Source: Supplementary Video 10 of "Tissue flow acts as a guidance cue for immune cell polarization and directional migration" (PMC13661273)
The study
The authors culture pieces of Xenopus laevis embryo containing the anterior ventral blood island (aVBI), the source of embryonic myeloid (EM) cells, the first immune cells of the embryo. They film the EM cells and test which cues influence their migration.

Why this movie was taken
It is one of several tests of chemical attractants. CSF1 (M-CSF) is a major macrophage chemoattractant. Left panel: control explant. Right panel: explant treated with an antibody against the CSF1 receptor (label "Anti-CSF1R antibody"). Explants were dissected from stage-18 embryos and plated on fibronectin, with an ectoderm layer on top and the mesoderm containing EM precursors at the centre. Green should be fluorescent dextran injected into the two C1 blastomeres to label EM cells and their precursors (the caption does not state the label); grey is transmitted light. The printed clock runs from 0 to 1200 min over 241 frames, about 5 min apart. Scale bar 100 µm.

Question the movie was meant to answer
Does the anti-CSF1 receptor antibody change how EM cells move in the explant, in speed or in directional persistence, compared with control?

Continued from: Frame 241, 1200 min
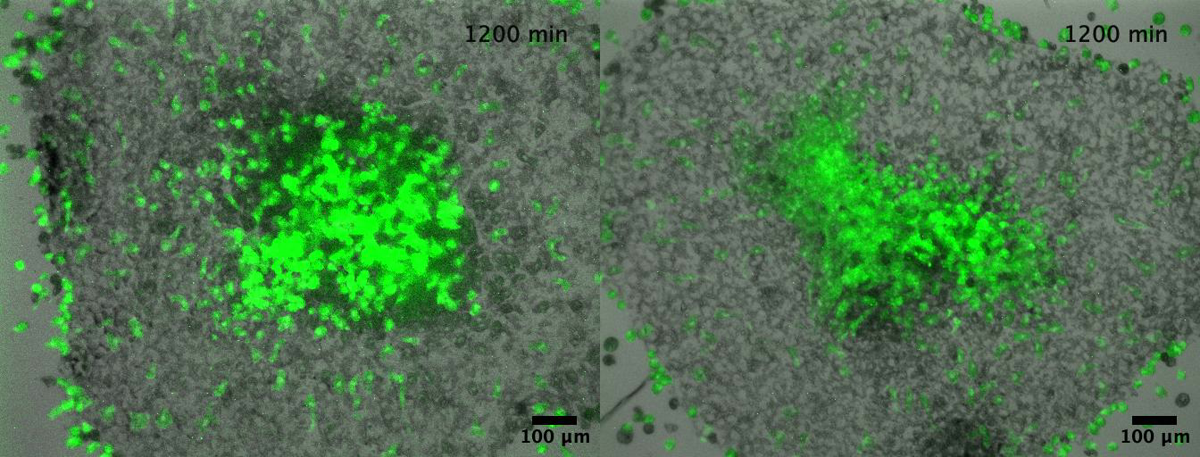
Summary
EM cells, the embryo's first immune cells, leave a cohesive mesodermal source by loosening contacts one by one and crawling beneath or within the spreading ectoderm, probably by actin-driven protrusion. At 0 min both explants hold a packed labelled mass and scattered single cells; the antibody explant starts smaller and two-lobed. By 70 min a few cells travel tens of micrometres while most merely change shape. By 385 min separate cells occupy much of the tissue between source and rim in both. At any time only a minority, mostly a fifth to two fifths, are clearly elongated, so movement is episodic. Release is not one-way: internal control gaps open and close, and the antibody-treated lobes join around 610-650 min before fraying again. Labelled cells line both rims by 795 min, and some cross onto bare substrate from about 775-805 min with antibody and about 815 min in the control. By 1200 min the control mass is a porous network and the treated one diffuse. Mutual repulsion, random crawling and ectoderm expansion could all contribute to this spread.

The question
Probably not, in this pair of explants. Cells tracked in hour-long stretches, relative to the spreading tissue, average 0.51 µm/min in both before 135 min, 0.44 control and 0.47 antibody at 135-385 min, 0.54 and 0.57 at 385-650, 0.63 and 0.69 at 650-945, and 0.82 and 0.74 after 945. Directional persistence (net distance over path) is 0.56-0.63 in both throughout. The small speed differences change sign, and a sustained 20% slowing or a halving of persistence time should have shown. One caution: outward drift is smaller with antibody at 385-650 min and after 945 min, though the two-lobed source makes 'outward' hard to define.

This argues against a strong need for CSF1R signalling, provided the antibody blocks the *Xenopus* receptor; the movie contains no test of that. In zebrafish lacking csf1r, early macrophages form but fewer leave the yolk (PMC7237208), so a different stage or environment may matter. There is one explant of each kind, the sources began unequal, the control outgrows the field so its farthest cells are lost, and late tracks are noisy. Several explants and a check of receptor block are needed.

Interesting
First, labelled cells collect along the ectoderm border and some cross it (about 775-1200 min), at least one stretching outward before it leaves. The border may slow cells or offer a preferred substrate. Accumulation is clear; the cause is uncertain, since the advancing sheet also catches cells. Tracking relative to labelled ectoderm on patterned fibronectin would separate these.

Second, the source loosens and repacks repeatedly: control gaps open at 720-795 min and partly close by 820-845 min, while the treated lobes join and later fray. Weak, reversible adhesion could regulate release. I am moderately sure of the rearrangement, but depth overlap could mimic it. Confocal imaging with cadherin reporters or perturbation would test this.

Third, cells may repel on contact, as *Drosophila* hemocytes do (PMC4398973). Two touching control cells part around 50 min, and one moves over 40 µm in the next 5 minutes. More broadly, before 795 min, pairs with centres under about 22 µm apart separate by 3-5 µm in 15 minutes in both explants, against under 1 µm for pairs 60-90 µm apart. Simple crowding would do some of this. Comparing velocity changes after many collisions with those of free cells, and lowering cell density, would test it.

